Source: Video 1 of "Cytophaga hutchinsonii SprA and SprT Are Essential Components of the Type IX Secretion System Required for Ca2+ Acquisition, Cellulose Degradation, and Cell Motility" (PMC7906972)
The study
The authors delete single genes (sprA or sprT) predicted to encode parts of this protein secretion system in C. hutchinsonii, a cellulose-digesting bacterium, and compare the mutants with the wild type in growth, ion content, cellulose use, protein secretion and cell motility.

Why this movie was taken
It is the wild-type reference for observing individual cells on glass; the other two movies show the mutants. Cells were grown on PY2T agar plates with 2 g/L glucose for about 4 days, suspended in TC buffer (10 mM Tris, 8 mM CaCl2, pH 7.3), put into a tunnel slide and left for 5 min. Cells at the glass cover slip were filmed by phase contrast on a heated stage at 30°C. There is no fluorescent marker. One panel, with black bars at the sides. Frame interval, duration and scale are not stated; many stored frames are repeats.

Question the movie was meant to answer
How do individual wild-type cells behave on a glass surface, and do they change position over time?

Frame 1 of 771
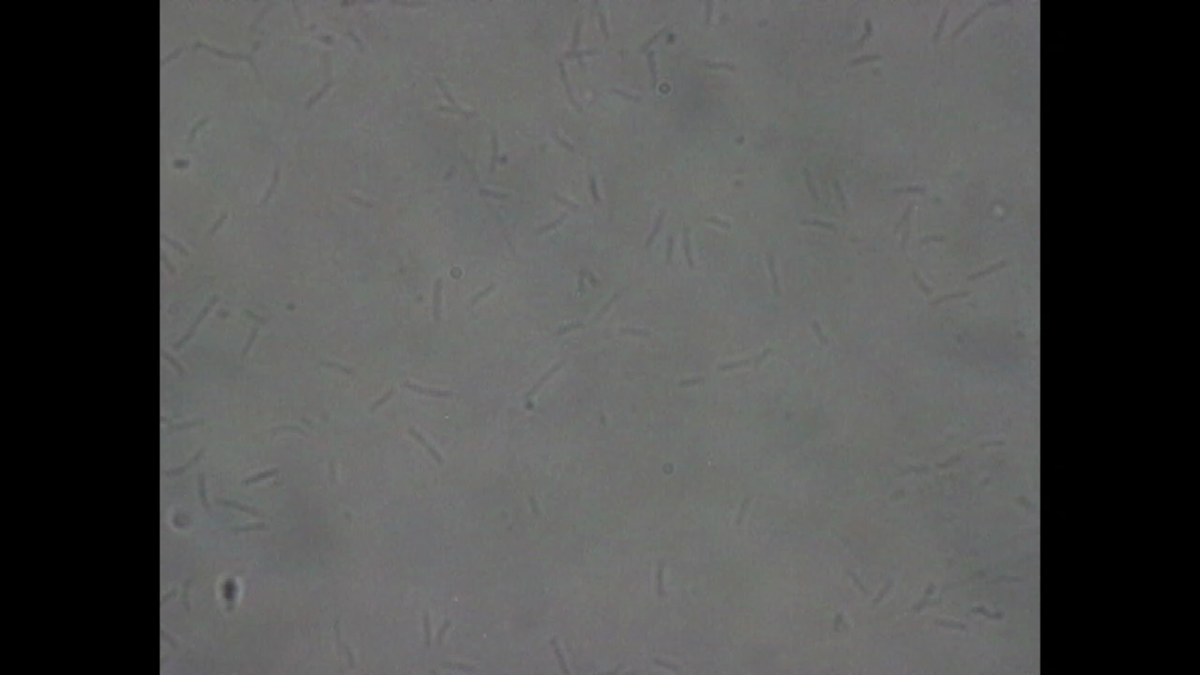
The cells are wild-type Cytophaga hutchinsonii, slender and flexible Gram-negative rods with no flagella that digest cellulose while in contact with it and travel over surfaces by gliding. Their type IX secretion system moves proteins across the outer membrane. In the related Flavobacterium johnsoniae, SprA forms the outer-membrane channel, and a motor powered by the proton gradient across the inner membrane drives both secretion and gliding; surface adhesins exported by the system are carried along the cell, grip the substrate and pull the cell forward. C. hutchinsonii has related genes, but its homologue of the main adhesin, SprB, is reported to be unnecessary for gliding [PMC8564354], so which proteins grip the surface is unclear. Losing sprA or sprT could therefore affect secretion and movement together, and this movie sets the wild-type baseline on glass. The calcium in the buffer may support adhesion or the machinery itself.

After settling, many separate rods lie lengthwise near the cover slip, probably attached along their flanks. They point in all directions, so neither flow nor packing has aligned them. Several are gently curved, consistent with a flexible envelope, and some touch end to end or at an angle, either as recently divided pairs or chance contacts. Fainter rods probably lie slightly off the glass. A single frame cannot show whether any cell is gliding, only that most have room to do so.

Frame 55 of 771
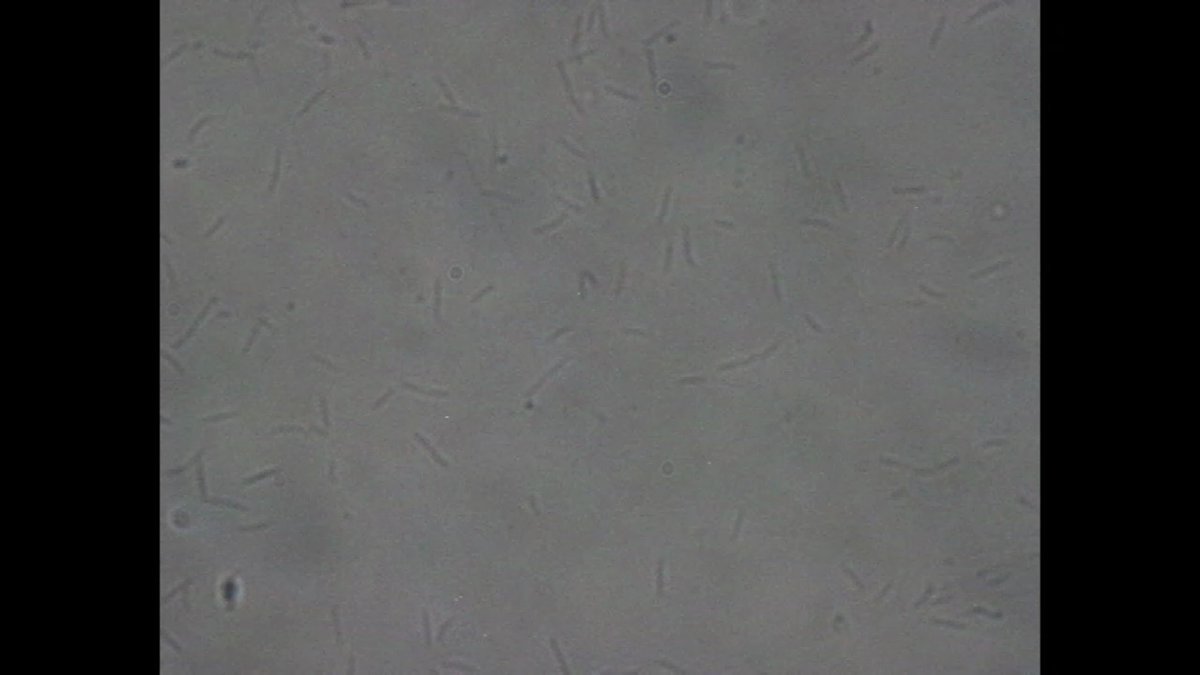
Individual cells now change position independently, and mostly along their own axes, as expected if some are gliding while others stay attached. At the left edge, a nearly flat rod advances inward by most of a cell length while the cells around it hold still. In the loose fan near the centre, one rod moves outward along its axis by about two thirds of a length and steepens while the two beside it barely move. To the right of the fan, another rod advances partway along its own long axis while its near-parallel partner stays put. Flow or stage drift would carry neighbours together, so these differences point to forces acting cell by cell.

Other rods change angle: a crowded pair on the right opens into a narrow V, and below the fan a slanted rod slides upward and ends closer to upright. Such turns could come from a motor working while one end is held, or from Brownian motion of a loosely held cell. The lengthwise shifts favour active gliding, but without a known frame interval no speed follows. Many rods hold their place, so over this interval movement is patchy rather than uniform.

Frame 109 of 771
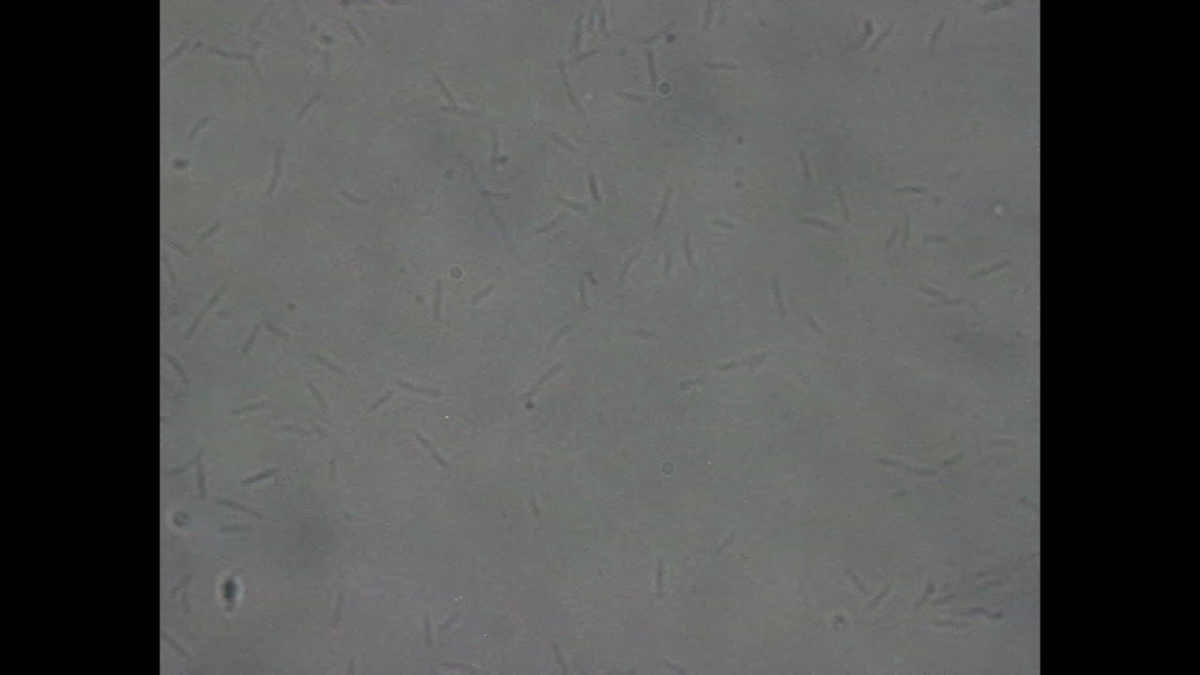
Neighbouring cells now travel in opposite directions, strengthening the case for active gliding over drift. Near the left edge, two rods meet end to end, then the lower one pulls away mostly lengthwise, leaving a clear gap; the fainter rod just below it creeps the other way along its own axis. That rod's shift builds up gradually, whereas the separating rod mostly holds its place and then moves late. The delay would fit adhesins gripping and releasing, or a contact giving way, but neither can be seen. The separation also shows this contact was not permanent, though these could still be sister cells.

Above them, the nearly flat rod that set out from the left edge keeps its heading for about another two thirds of a cell length, the most persistent run so far. Beyond it, an upright rod swings away from two neighbours into a slant, probably turning about a loosely held end, so Brownian motion still cannot be excluded for pivots. Other rods nearby stay almost fixed, making patchiness a persistent feature: cells differ in attachment, motor activity, or both.

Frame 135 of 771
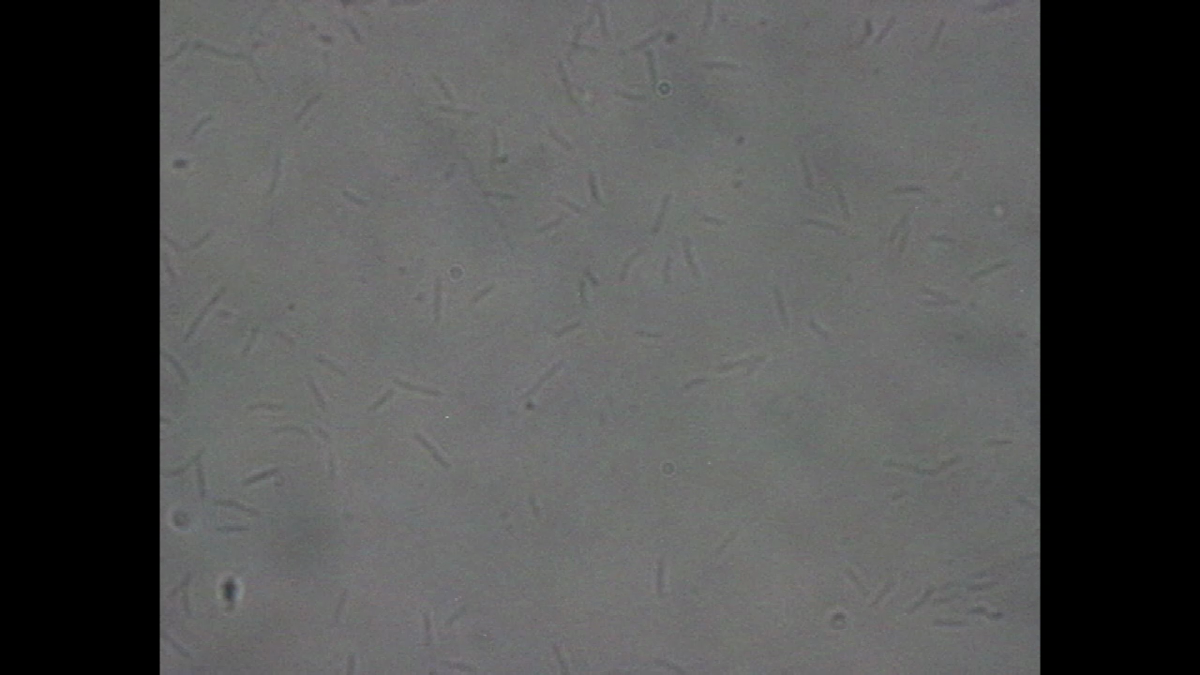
Gliding-like travel continues cell by cell, with no shared direction. At lower left, a rod holds its slant at first, then over the second half of the interval moves lengthwise by about half a cell length and flattens into a slight curve, while the curved rod just below barely shifts. Farther up the left side, another rod slides the opposite way along its axis, toward a neighbour. The curve suggests the envelope bends under uneven pull or drag, though rotation of an already bent cell could look similar.

Contacts both form and break. Between those two rods, an end-to-end pair stays joined for most of the interval, then its right member shifts away and fades, perhaps lifting slightly from the glass. Near the left edge, a slanted rod swings up and lies against the top of an upright one. Brownian motion could explain the swing, but sustained lengthwise displacement beside nearly fixed cells fits intermittent adhesin-driven pulling better. The adhesins themselves remain unseen.

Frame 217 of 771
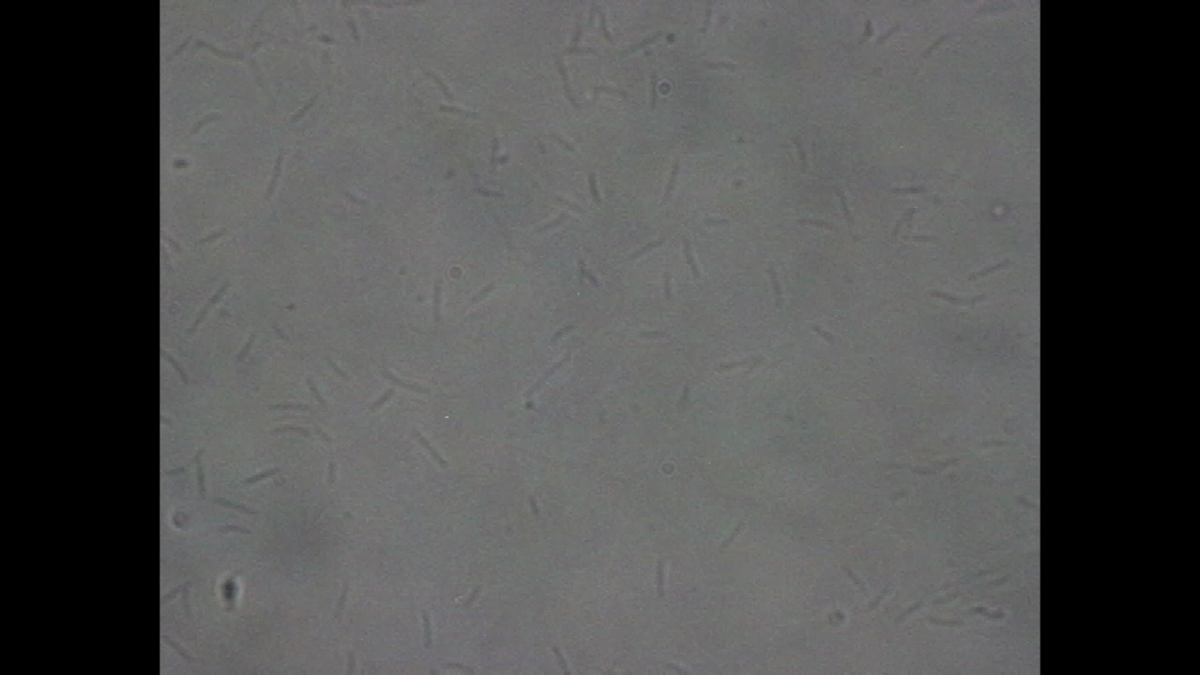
Cells keep making journeys along their own axes, and the runs lengthen. In the central fan, the upper rod, which had already moved outward, travels up and away by most of a cell length, chiefly in the second half of the interval. A lower rod slides the opposite way by a shorter distance, while the steep rod beside it stays fixed. Such opposed travel fits separately powered cells rather than flow. To the right, a steep rod that had been slipping down its axis now climbs back up it, so a single cell can also reverse.

A third fan rod swings flatter. To the lower right of the fan, an isolated rod goes from nearly flat to slanted, then shrinks to a dark spot before lying nearly upright. It probably stood up on one pole and lay down again; in a related glider, cells also attach by one end and rotate [PMC5879114], though loose attachment alone could allow this. On the left, the flat rod from the edge slides alongside its curved neighbour without dragging it along, so closeness does not couple their movement. Many cells still hold their place, probably through firmer attachment or inactive motors.

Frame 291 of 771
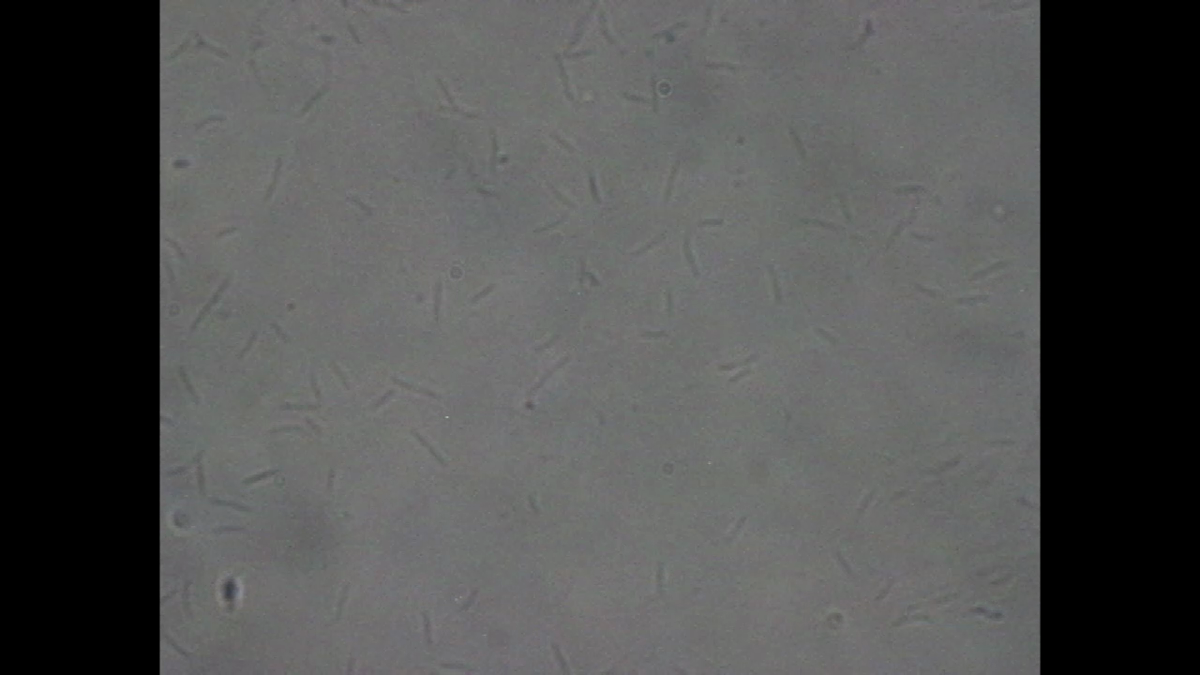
The cells keep making separate lengthwise movements, and contact does not fix two rods together. Right of centre, a rod overlapping its partner's end slides back along it by roughly half a cell length until the two lie side by side, mostly in the first half of the interval, while the partner barely moves. Near the right edge, an end-to-end pair parts as its left member withdraws; near the top, a rod travels lengthwise until it meets an upright, nearly stationary cell.

At the left edge, a rod advances along its axis by about half a cell length, mainly from mid-interval, and keeps its direction beside almost fixed cells, as motor-driven travel would. Below the central fan, the isolated rod goes on tipping: it slants, shrinks to a spot, stands upright, then is left short and faint. One pole probably stays held while the rest of the body lifts and falls. At upper right, two rods disappear late, one after sliding upward, so some cells probably leave the glass or the focal plane altogether. Movement remains patchy, with short advances rather than continuous travel.

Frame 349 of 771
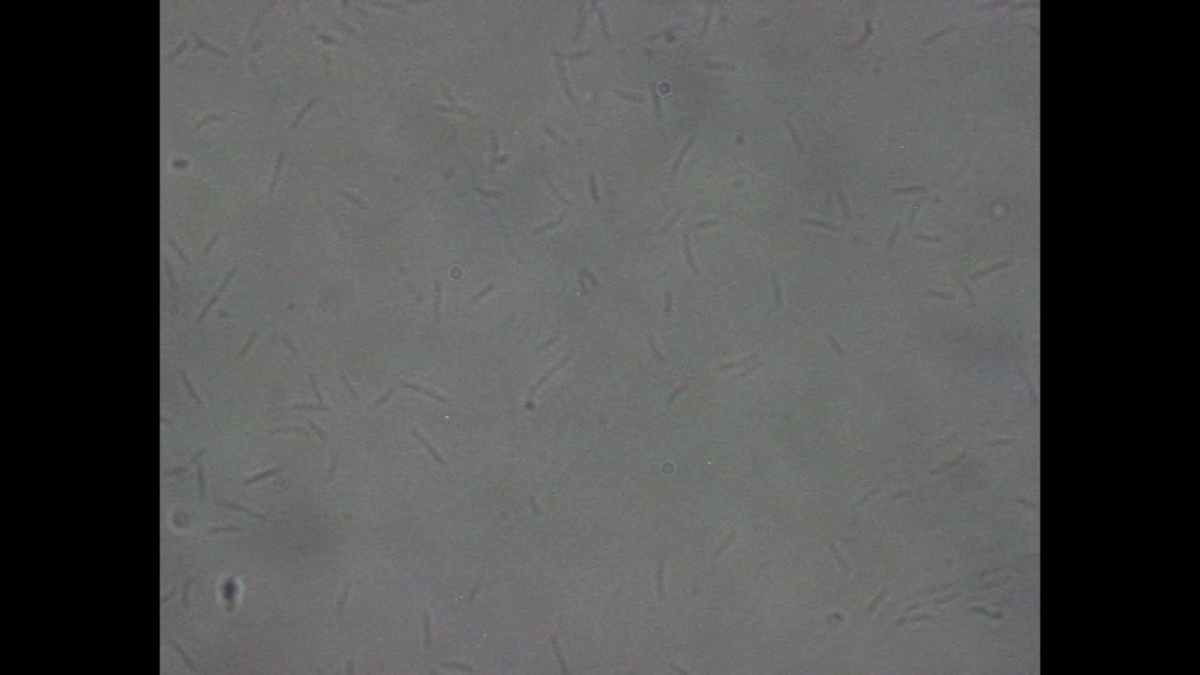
Individual cells continue to make self-directed advances, and a neighbour's movement still does not carry them along. In the central fan, the third rod, which had earlier swung flatter, slides up along its axis by roughly half a cell length, mostly in the second half, and ends close to an almost stationary angled pair. The upper fan rod also moves on up its axis. Their shared direction alone could suggest local flow, but the fixed pair beside them and a steep rod to the right slipping the opposite way argue against it; gliding remains the better explanation.

Turning is also common. Near the left edge, a shallow rod turns steep early and then largely keeps that angle. Below the fan, a flat rod shrinks to a spot in the first half and comes out steep, as if it stood on one pole and lay down at a new angle, and the neighbour that had been tipping lies down as a full-length slanted rod. One-ended attachment followed by renewed contact along the flank would fit both, though Brownian swinging could start either turn. At upper right, a rod reappears close to where one was lost, probably settling or entering focus, so the surface population appears to exchange with nearby liquid.

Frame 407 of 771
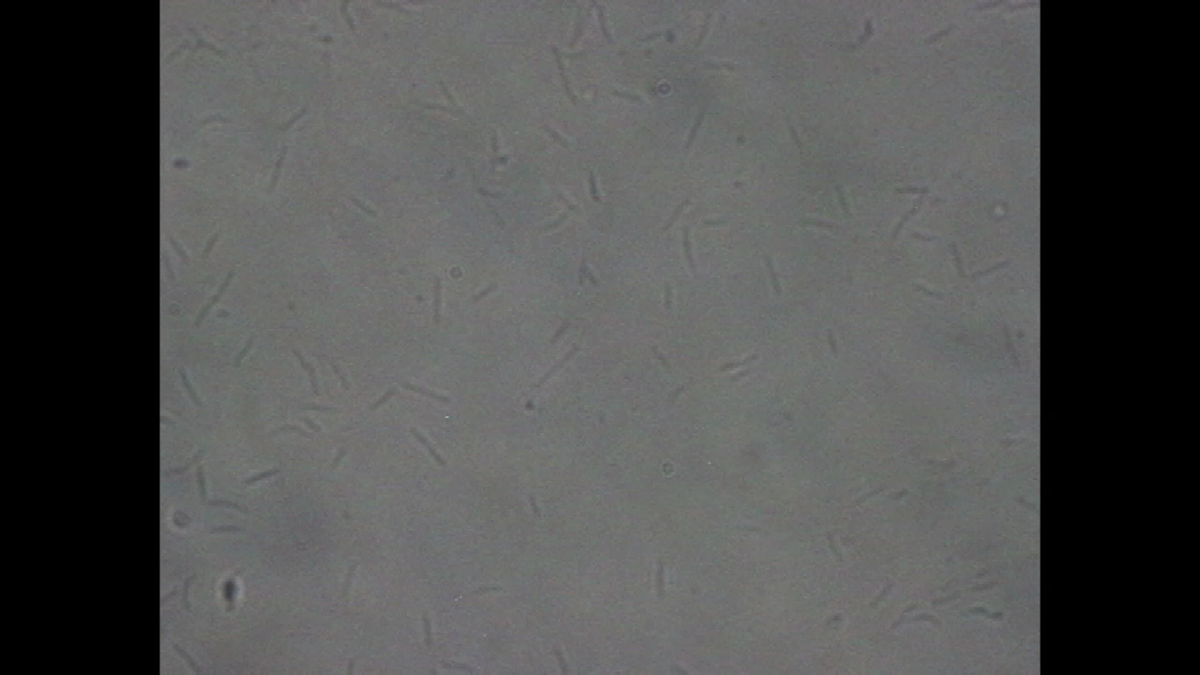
Gliding is now most convincing in cells that keep one heading. Near the right edge, a slanted rod climbs steadily along its axis by roughly a cell length, passing its nearly stationary neighbour until only its trailing end meets that neighbour's end. Below it, a rod at the edge advances by a similar distance. The upper rod of the central fan, already on its way outward, continues for over half a cell length while the angled pair behind it stays fixed. Such persistence fits motor-driven travel better than Brownian motion.

Several of these runs share a direction, so slight local flow could contribute, but below the fan a rod slips the opposite way, at lower left one slides sideways up to an upright cell, and many others stay put.

Cells also switch between travelling and turning. Toward the bottom, right of centre, a slanted rod climbs and steepens, then late in the interval lies nearly flat and faint close by, while another near the bottom swings from steep to nearly flat. Both probably keep hold by one end while the rest of the body lifts, so a sudden loss of the old outline need not mean the cell has left the glass.

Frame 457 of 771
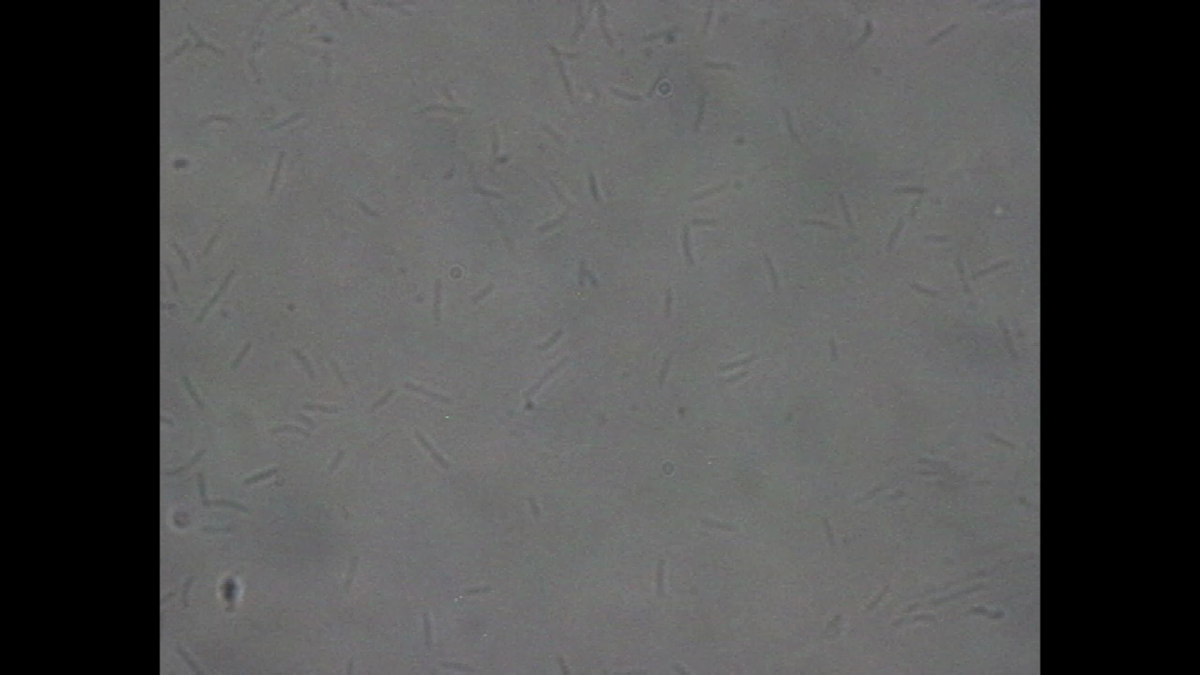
Gliding in these cells combines lengthwise travel with turning. Beside the fixed pair right of the central fan, the third fan rod, which had been creeping up its axis, curves over the pair, flattens around mid-interval, and ends roughly a cell length on, clear of them. Its continued heading fits motor-driven travel better than Brownian motion; the turn could mean one end gripped longer than the other. Above it, the upper fan rod also moves on.

Opposed travel continues, arguing against flow. Below the fan, the long rod slips down its axis toward a dark particle. Farther right, a rod creeps downward past its angled neighbour, which barely moves. Lower still, the rod that had turned flat becomes distinct and shifts lengthwise by about half a cell length, so it resumed travel after turning.

Between these, two nearby rods tip rather than leave: one shrinks to a spot, lies upright, then shrinks again by the end, while the other fades from mid-interval and comes back steep. Standing on one pole, with the body pointing away from the glass, would look like this. At lower right, several rods come to lie roughly in line, by chance or through contact. Many other cells stay put.

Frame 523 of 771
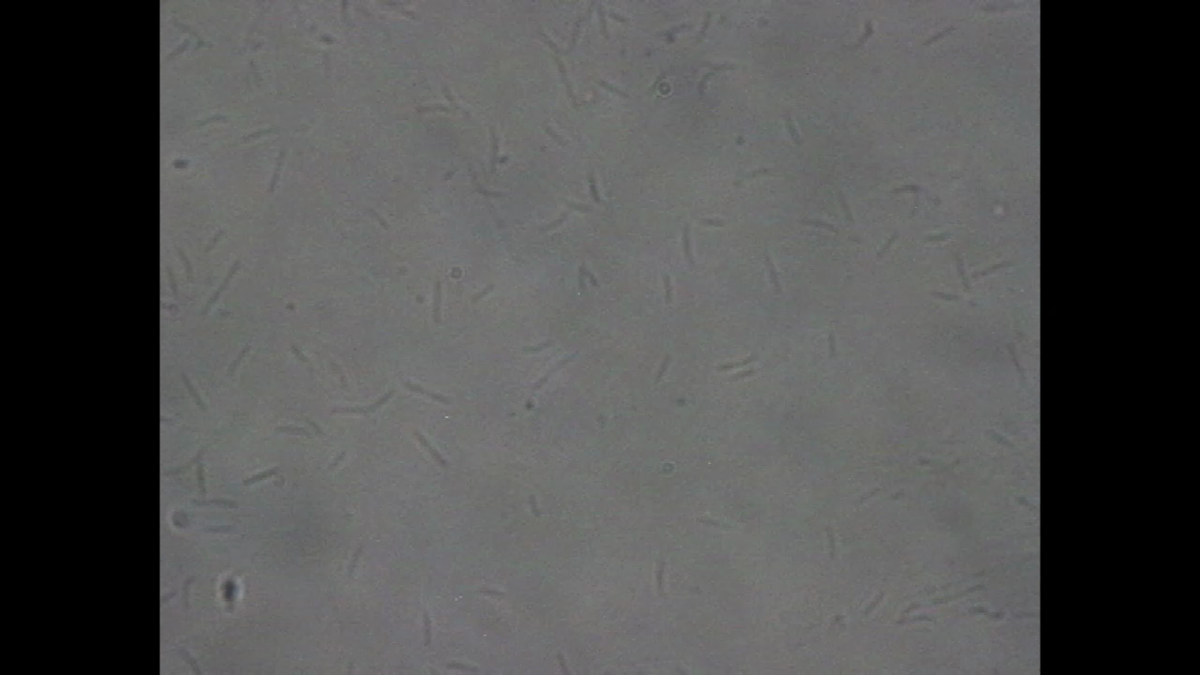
Gliding persists in some cells while another moves back along its axis. The third fan rod, now beyond the angled pair, moves on by about another cell length in the same general direction and grows faint, so it may be losing contact with the glass. Near the top, the upper fan rod climbs until it meets a flat one, and its front then bends over along that cell. Below the fan, the rod that had slipped toward the dark particle backs away late by a fraction of its length. Back-and-forth motion on glass is known in F. johnsoniae [PMC12239597], but over so short a distance, Brownian slippage could also explain it.

Cells also make new contacts. On the left, the flat rod that came from the edge slides away from its curved neighbours and by mid-interval meets the end of a slanted rod; the two stay joined, so a chance meeting can look like a recently divided pair. At upper left, a rod glides away lengthwise by most of a cell length toward a curved cell. Toward the right edge, a rod flattens and advances toward an angled pair, which barely moves. Many others hold position, consistent with cell-by-cell adhesion and propulsion.

